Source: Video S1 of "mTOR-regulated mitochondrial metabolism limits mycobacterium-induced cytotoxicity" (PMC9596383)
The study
The authors infect transparent zebrafish larvae with Mycobacterium marinum (Mm), a close relative of the tuberculosis bacterium, and ask how the host kinase mTOR, a regulator of metabolism, affects infected macrophages and the course of infection.

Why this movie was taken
It follows macrophages live in an infected larva homozygous for a nonsense mutation in mtor (sa16755), 2 days after infection through the caudal vein. Blue is fluorescent Mm. Magenta is macrophages, labelled by membrane-targeted tdTomato (mfap4:tdTomato-CAAX). Green is secreted annexin V-YFP, expressed ubiquitously (ubb:secA5-YFP); it accumulates on the surface of cells undergoing apoptosis and other regulated forms of cell death. Single-panel time-lapse confocal microscopy in an anaesthetised larva embedded in agarose. The printed clock runs from 0:00:00 to 3:15:00, read as hours:minutes:seconds. Scale bar 10 µm. There is no mTOR-sufficient control in this movie.

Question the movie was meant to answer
What happens over time to macrophages with and without bacteria, in shape, membrane signal and annexin V labelling?

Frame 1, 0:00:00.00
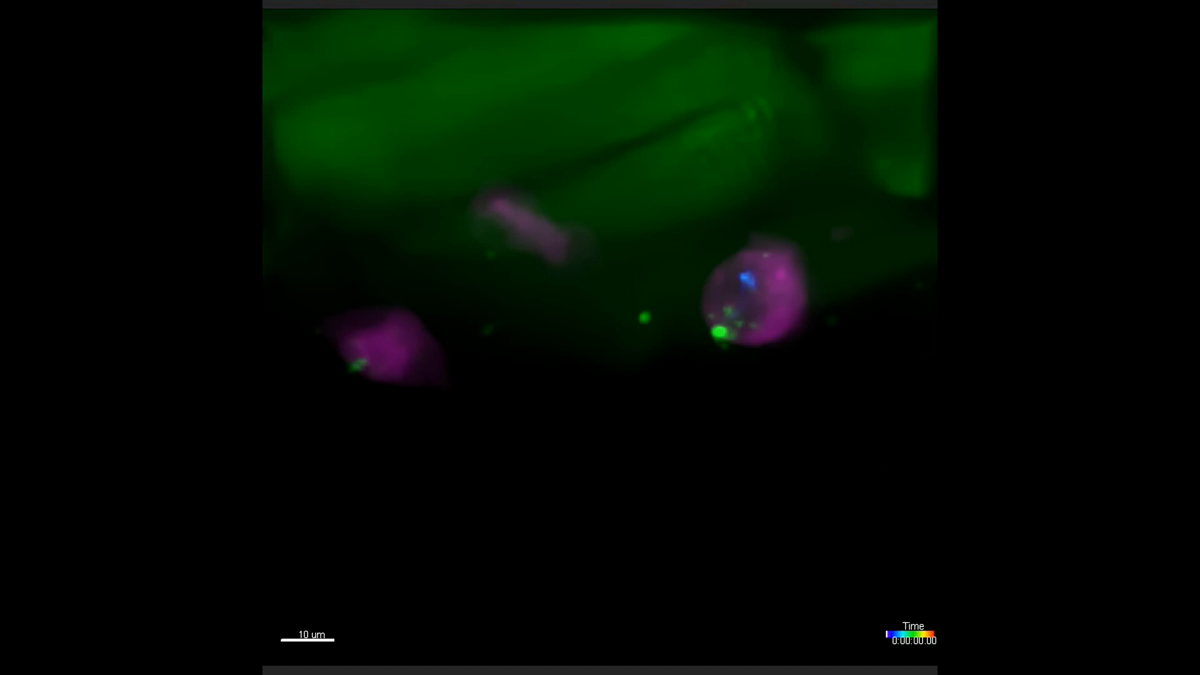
Macrophages here patrol the tissue beside the trunk muscle, engulfing mycobacteria and dying cells. Mm can survive inside them, so the outcome depends partly on whether the host cell stays alive. mTOR normally supports the growth and energy metabolism of cells, and this mutant larva tests how macrophages fare when that support is impaired. Secreted annexin V reports death from outside: living cells keep phosphatidylserine on the inner leaflet of the plasma membrane, and annexin V binds once it is exposed or the membrane is breached.

At the start, one macrophage carries a small cluster of Mm. It is rounded, about 20 µm across, and its tdTomato membrane signal is still strong, though weaker over the part holding the bacteria, perhaps a large vacuole. Annexin V marks a bright spot at its edge and several small puncta, but does not outline the cell. The puncta are probably debris from dead cells, taken up or attached, although early local exposure is possible. Two macrophages without visible Mm are angular or elongated, as in migrating cells; the angular one also has an annexin V patch, so puncta alone do not separate infected from uninfected cells. The diffuse annexin V in muscle probably reflects ubiquitous production of the reporter. No macrophage is clearly dying yet.

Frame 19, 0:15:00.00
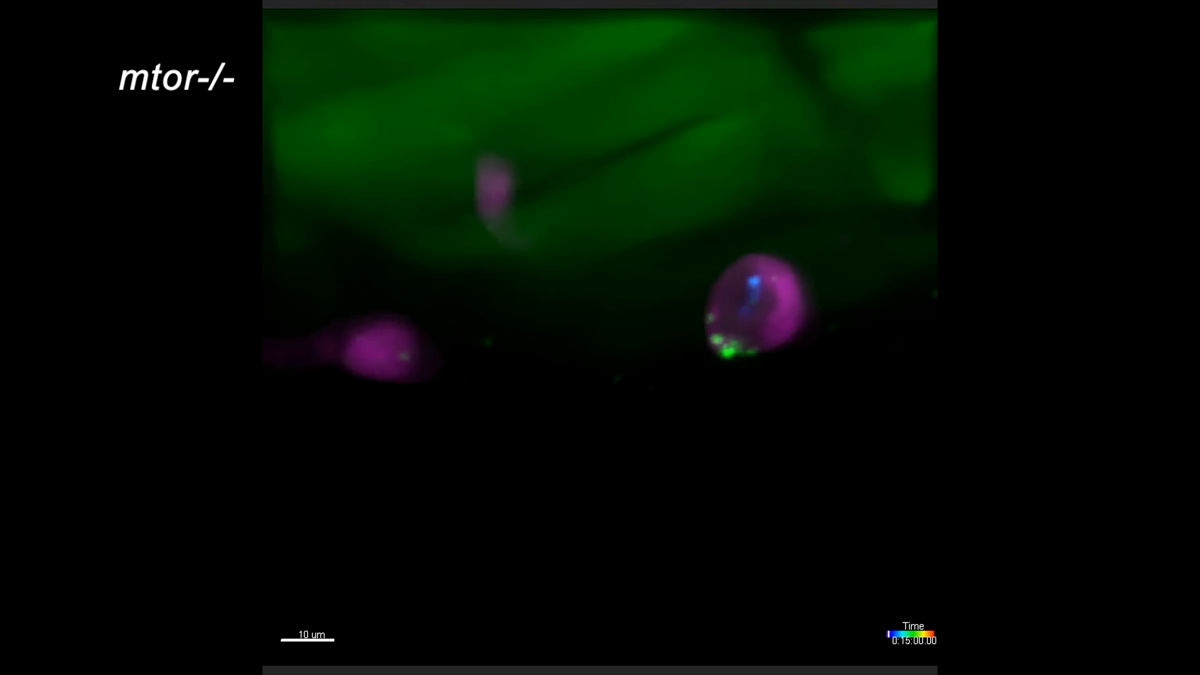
The macrophages without visible Mm keep crawling, while the infected one stays in place and gathers annexin V-positive material. Next to the muscle, one cell shortens from an elongated form by 5 minutes, moves about 15 µm over the muscle by 10, then turns back about 6 µm by 15. The other extends a faint process, draws in its corners, then by 15 minutes sends a long, thin process away from its body. Such remodelling needs working actin and energy, so these cells are alive despite the mtor mutation.

The infected macrophage loses its small protrusion and becomes smoother and rounder, with tdTomato still strong. A free annexin V particle about 10 µm away comes almost to its edge by 10 minutes and is no longer separate by 15, when several puncta cluster there. This supports captured debris, although uptake itself is not resolved. The puncta around the lower cell also change position, fitting mobile debris rather than a fixed patch of exposed membrane. Mm now appears as a short strand within the tdTomato-poor region, probably through reorientation, since 15 minutes is too short for much growth.

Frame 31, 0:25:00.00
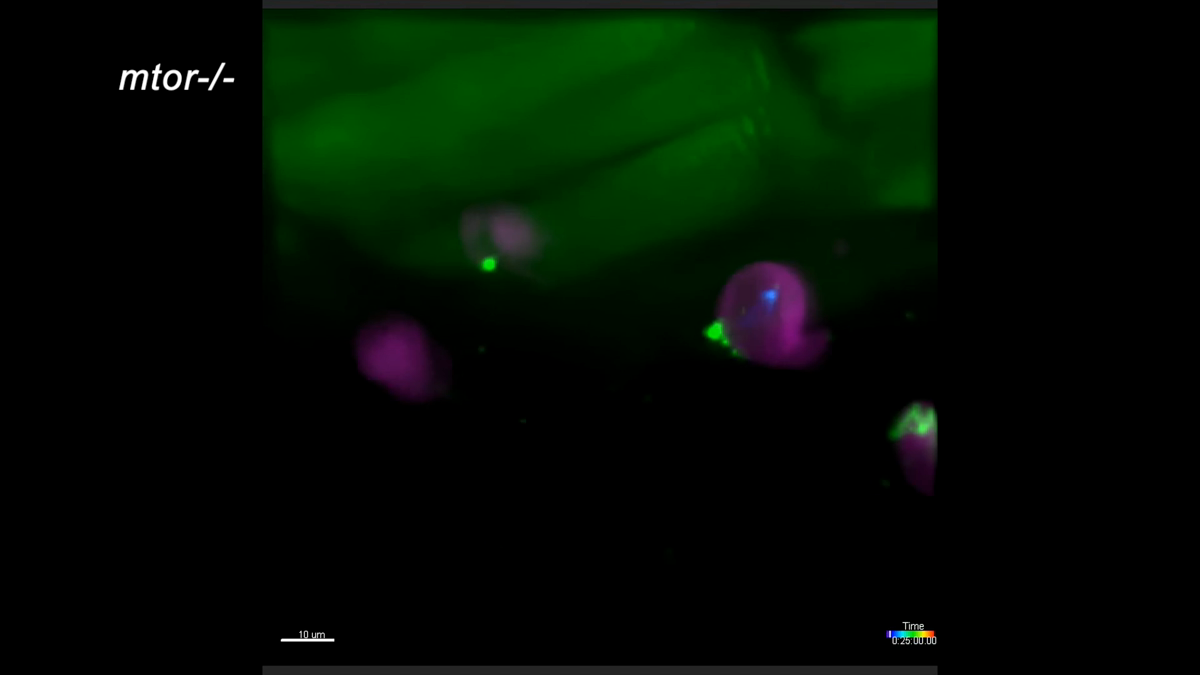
The infected macrophage is still alive and becomes polarised: by 25 minutes it pushes out a broad tdTomato-positive lobe on the side facing away from the muscle, so the rounding seen earlier was reversible. Over the same 10 minutes its annexin V puncta gather into a compact tip at roughly the opposite pole. Rearward flow of membrane and cortical actin probably sweeps attached or engulfed debris there; local phosphatidylserine exposure remains possible, but the rest of the surface stays unlabelled. Mm remains a small cluster with a faint strand, without clear growth.

The uninfected macrophages also keep remodelling. One retracts its long process completely, while the one by the muscle moves about 9 µm and rounds up, with annexin V puncta at its edge giving way to one bright spot, probably gathered cargo. A fourth macrophage, without visible Mm, appears within five minutes, most likely by crawling in, with abundant annexin V capping one end. That could be a heavy debris load or early death; its later movement should help decide.

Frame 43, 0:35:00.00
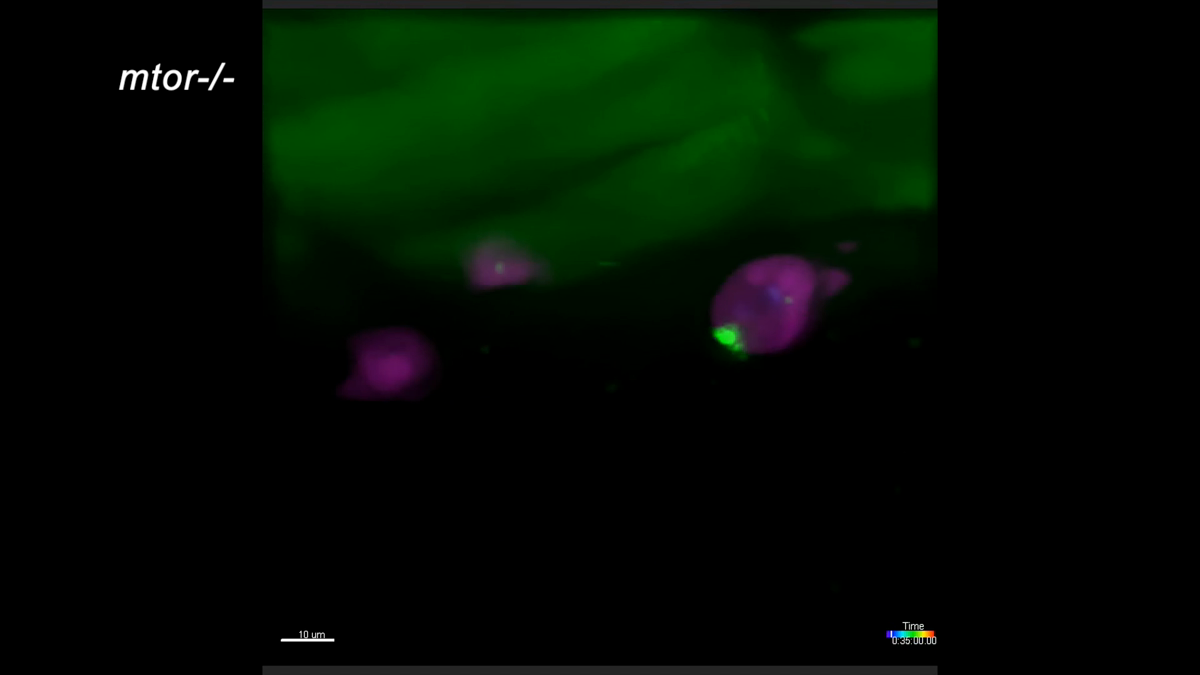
The infected macrophage keeps probing without migrating. It withdraws the broad lobe within five minutes, rounds up, then extends a smaller protrusion about 7 µm long from a new site, while its body barely moves. The protrusion lies almost opposite the annexin V tip, so the cell probably keeps its front-rear polarity; its narrow neck could also suit a bleb. Annexin V stays confined to that tip, apart from a small spot near Mm, and tdTomato remains strong, so debris still fits better than general membrane exposure. Mm looks fainter, more likely from reorientation in depth than from killing in ten minutes.

The annexin V-capped fourth macrophage is gone within five minutes, probably by crawling away, which favours a debris load over death, though passive transport is possible. The macrophage by the muscle loses its bright spot and moves about 6 µm, leaving only a faint punctum over its body; the spot may have been released or only passing, so calling it gathered cargo was premature. The other uninfected cell extends a new pointed process.

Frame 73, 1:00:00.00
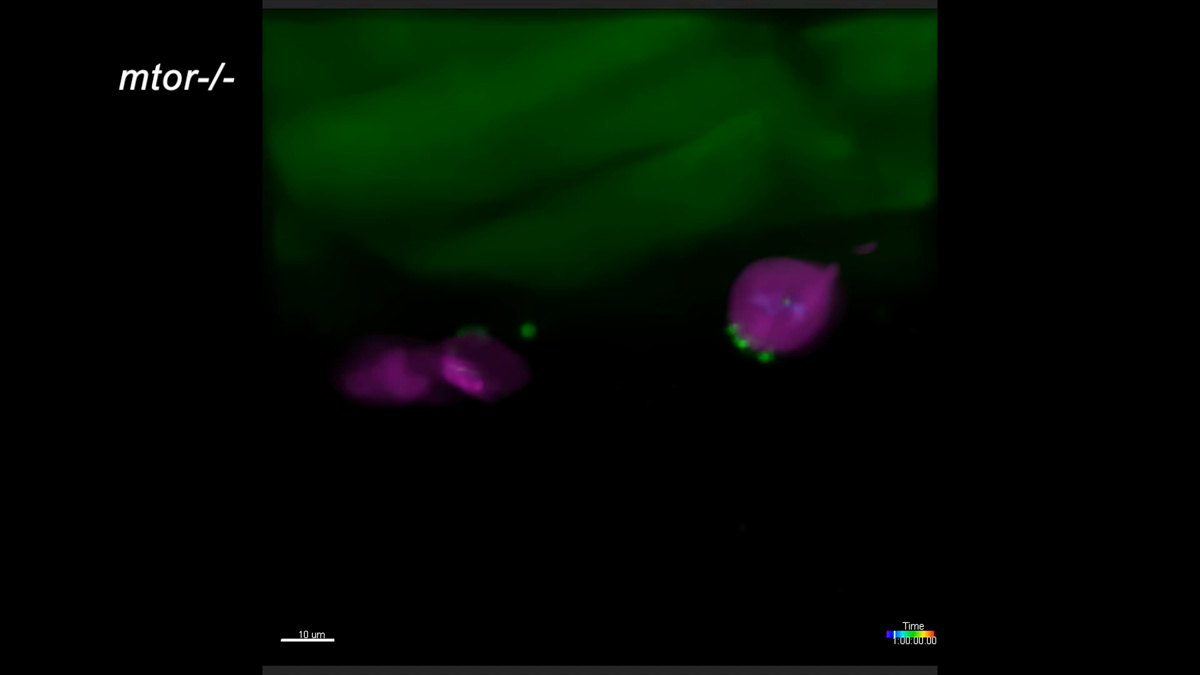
The infected macrophage stays alive and anchored, cycling through protrusions. It withdraws the earlier one, then from 45 to 55 minutes holds a broad, dim lobe at a neighbouring site, probably an actin-driven pseudopod since it outlasts a typical bleb. By 60 minutes only a short point nearer the muscle remains. Its interior also reorients: Mm almost disappears at 50 minutes and returns in several pieces by 60, while the annexin V side, previously the dimmer side of the cell in tdTomato, becomes about as bright as the other. That fits bacteria and vacuole turning out of and back into the plane, rather than killing and regrowth. The annexin V tip breaks into beads along the same edge after 45 minutes, with unlabelled membrane between, favouring a loosening debris clump.

At 55 minutes a faint streak of Mm signal about 2 µm long lies inside the lower macrophage, so that cell may also be infected; "uninfected" can mean only that no Mm is visible.

The macrophage by the muscle disappears after 55 minutes as another contacts the lower cell about 25 µm away. It may be the same cell, moving fast at 5 µm/min, or a newcomer; its annexin V cap could be debris or local exposure. A free annexin V particle about 3 µm wide appears nearby by 50 minutes, still uncollected.

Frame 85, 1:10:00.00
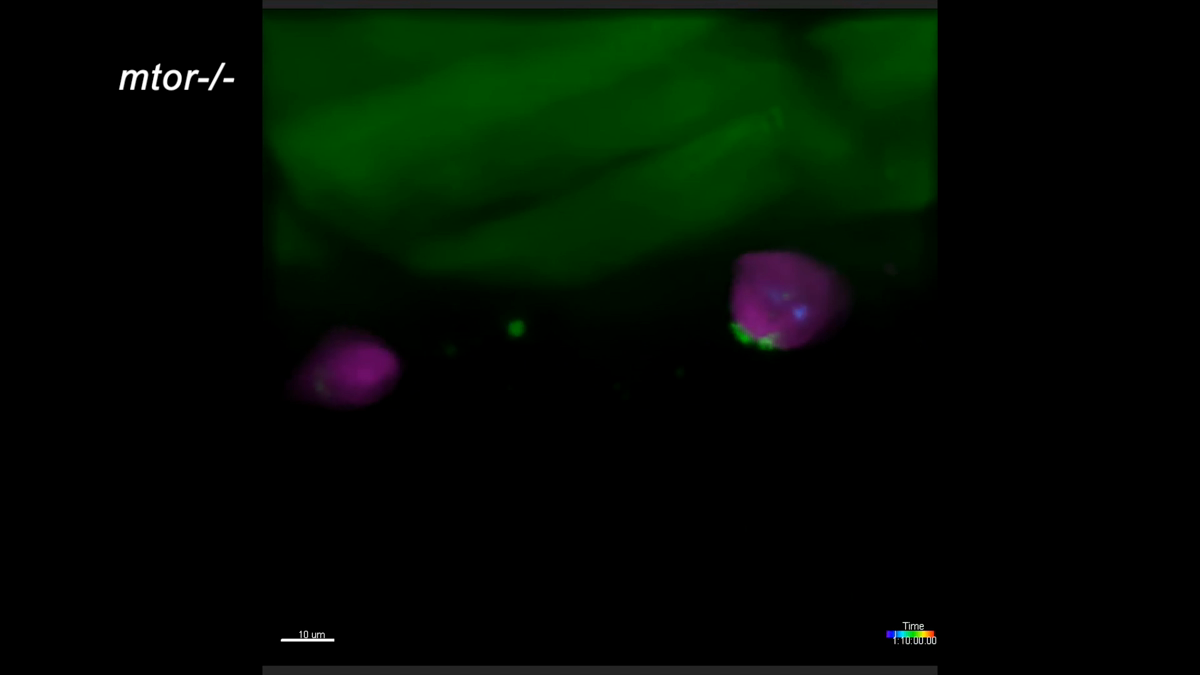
The pair without visible Mm separates, and the partner that carried the annexin V cap behaves like a living cell. By 65 minutes it has stretched into a smooth body about 20 µm long, lost its bright membrane fold and kept only faint puncta, so the cap was probably loose debris rather than lasting phosphatidylserine exposure. By 70 minutes one macrophage remains, most likely the lower cell because it occupies that site, with the partner having crawled away. Its faint rear punctum makes a swap possible. A dim annexin V particle lies where the partner had been, perhaps debris left behind. The larger free particle drifts only about 2 µm and escapes uptake, although macrophage membrane came within about 4 µm.

The infected macrophage stays anchored. It replaces its point first with a low bump toward the muscle at 65 minutes, then with a broad bulge on the side away from the other cells. Its annexin V beads regroup into two clumps at the same edge, supporting mobile debris, with no spread around the cell. Mm is brighter and compact again, now on the opposite side of the cell from its position in the first half hour, and tdTomato is now strongest on the annexin V side; both fit an internal turn of the cell, without clear bacterial growth.

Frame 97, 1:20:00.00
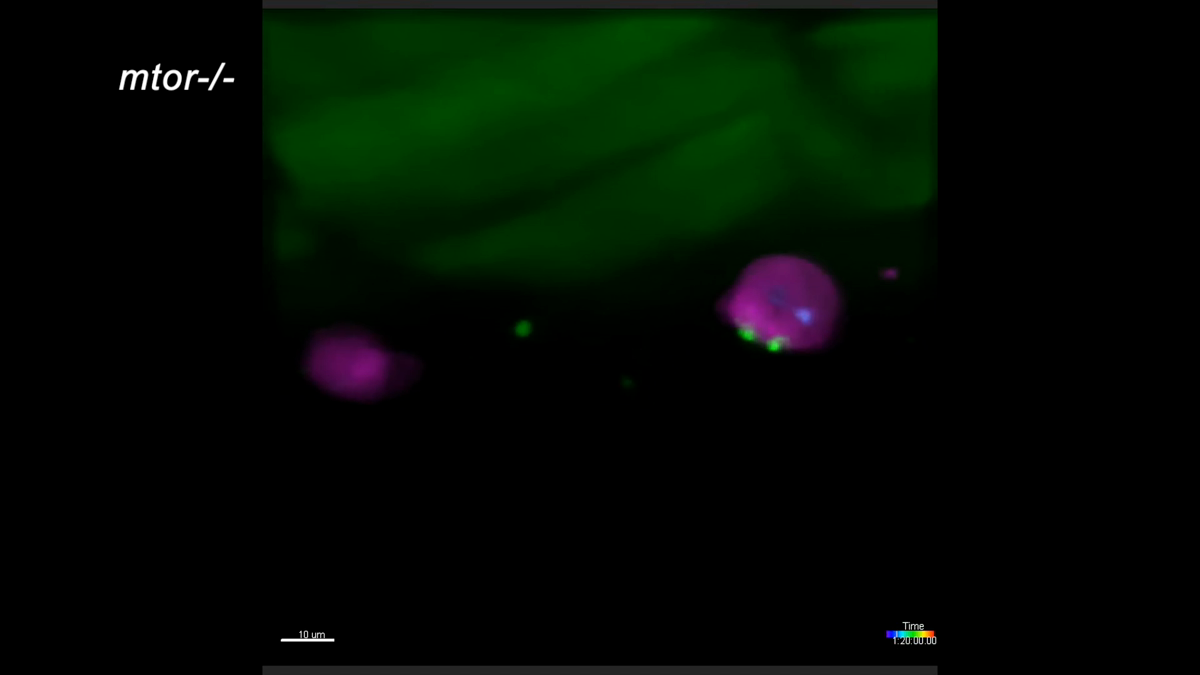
The infected macrophage keeps its actin machinery working but still does not migrate. By 75 minutes it replaces the broad bulge with a blunt lobe beside the annexin V clumps, facing away from the muscle. Within another five minutes it withdraws this and forms a short point toward the other macrophage. Its tdTomato brightens by about a fifth to a quarter over the whole cell, not only near the clumps, while the muscle dims, so a small depth shift explains this better than membrane folding. The two clumps become tighter but stay on the same edge, so there is still no sign of spreading phosphatidylserine exposure. Mm remains one compact spot beside a dim patch in the tdTomato-poor region, perhaps bacteria deeper in a vacuole.

The other macrophage, with no Mm visible in this plane, loses its faint rear punctum, then extends thin processes from both ends before keeping only the one facing the large free particle, which remains about 20 µm away and uncollected. A tdTomato-positive, annexin V-negative piece brightens about 9 µm beyond the infected cell. It was faintly present earlier, so it is probably the tip of another macrophage entering the plane, although a shed fragment is possible.

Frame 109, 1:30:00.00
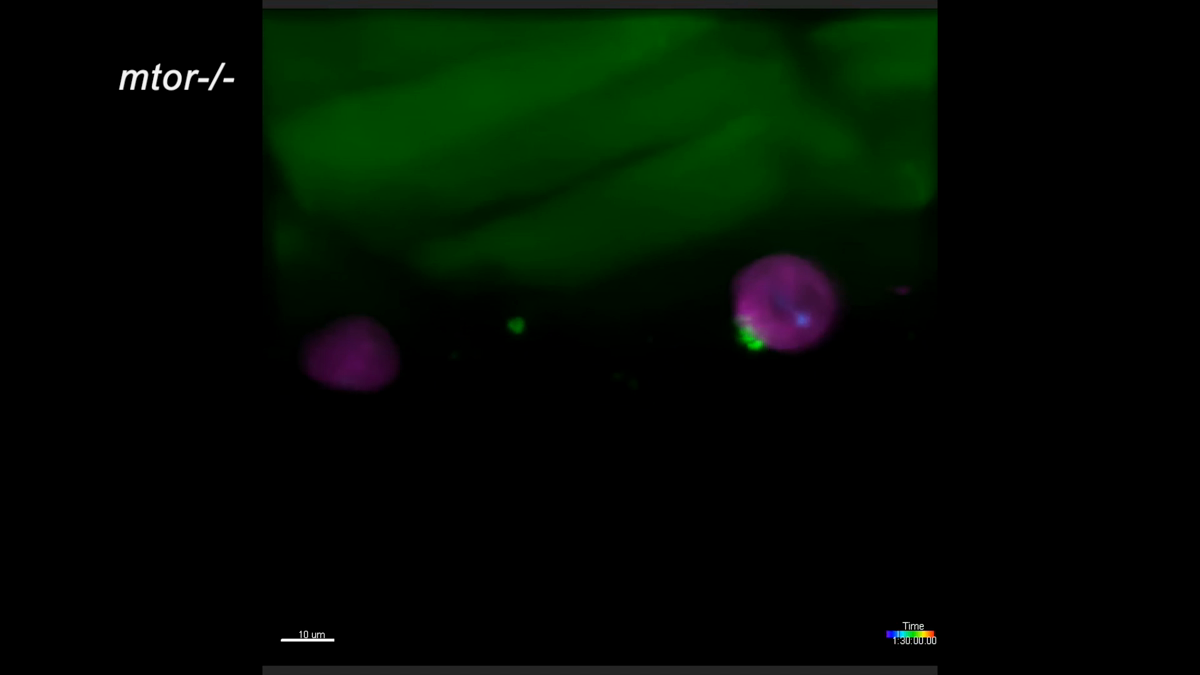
The infected macrophage pauses its protrusive activity. By 75 to 80 minutes it was still making a lobe and a point, but by 85 minutes it has withdrawn the point, and at 90 minutes it is a smooth sphere about 19 µm across. Cortical tension probably now outweighs actin-driven protrusion. Rounding can precede death, but this cell has recovered from it before, has not swollen and keeps its tdTomato signal. Its two annexin V clumps loosen into beads along the edge by 85 minutes, then gather into one cluster at 90, again fitting mobile debris rather than spreading phosphatidylserine exposure. Mm stays the same compact spot with its dim neighbour.

The other macrophage, with no Mm visible here, draws in its process, briefly forms a bright membrane band, probably a fold, then smooths into a rounder, dimmer body. It remains free of clear annexin V labelling, and the infected cell dims slightly at the same time, so its dimming more likely reflects unfolding plus a depth shift than membrane loss. The large free particle remains uncollected. The tdTomato-positive piece beyond the infected cell changes shape and fades, giving no support for a macrophage moving in.

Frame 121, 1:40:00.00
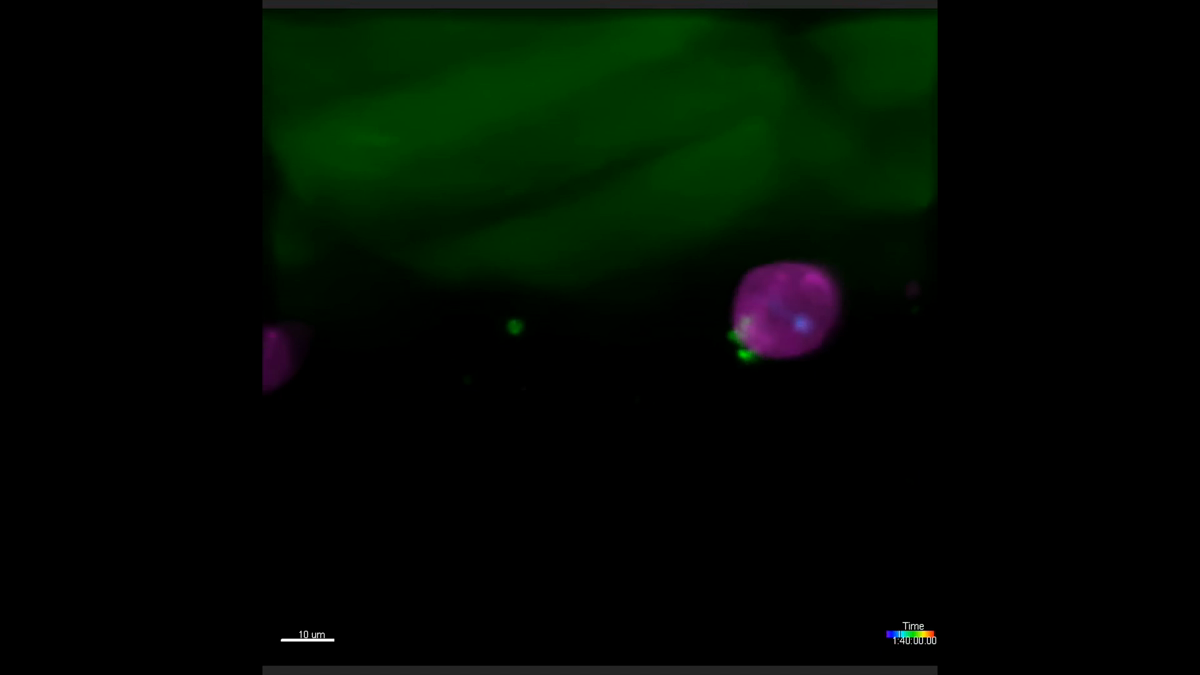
The macrophage without visible Mm switches from resting to fast crawling, while the infected one stays rounded and anchored. By 95 minutes the crawling cell has gathered into a brighter body with a dim lobe toward the muscle. Within another five minutes its trailing edge moves about 16 µm and most of the cell leaves the field. The muscle and large free particle stay put, so this is active migration rather than tissue drift. The recovered tdTomato signal confirms that its earlier dimming was not lasting membrane loss. It heads away from the particle, which remains uncollected.

The infected macrophage extends no new protrusion, but its outline becomes slightly squarer and tdTomato patches appear along its muscle-facing side, probably from membrane folding or cortical contraction. Its annexin V cluster splits again, with pieces outside the tdTomato outline and a dimmer one over the body. That fits debris attached to the surface, perhaps partly engulfed, and annexin V still does not spread around the cell. Mm stays compact, without clear growth.

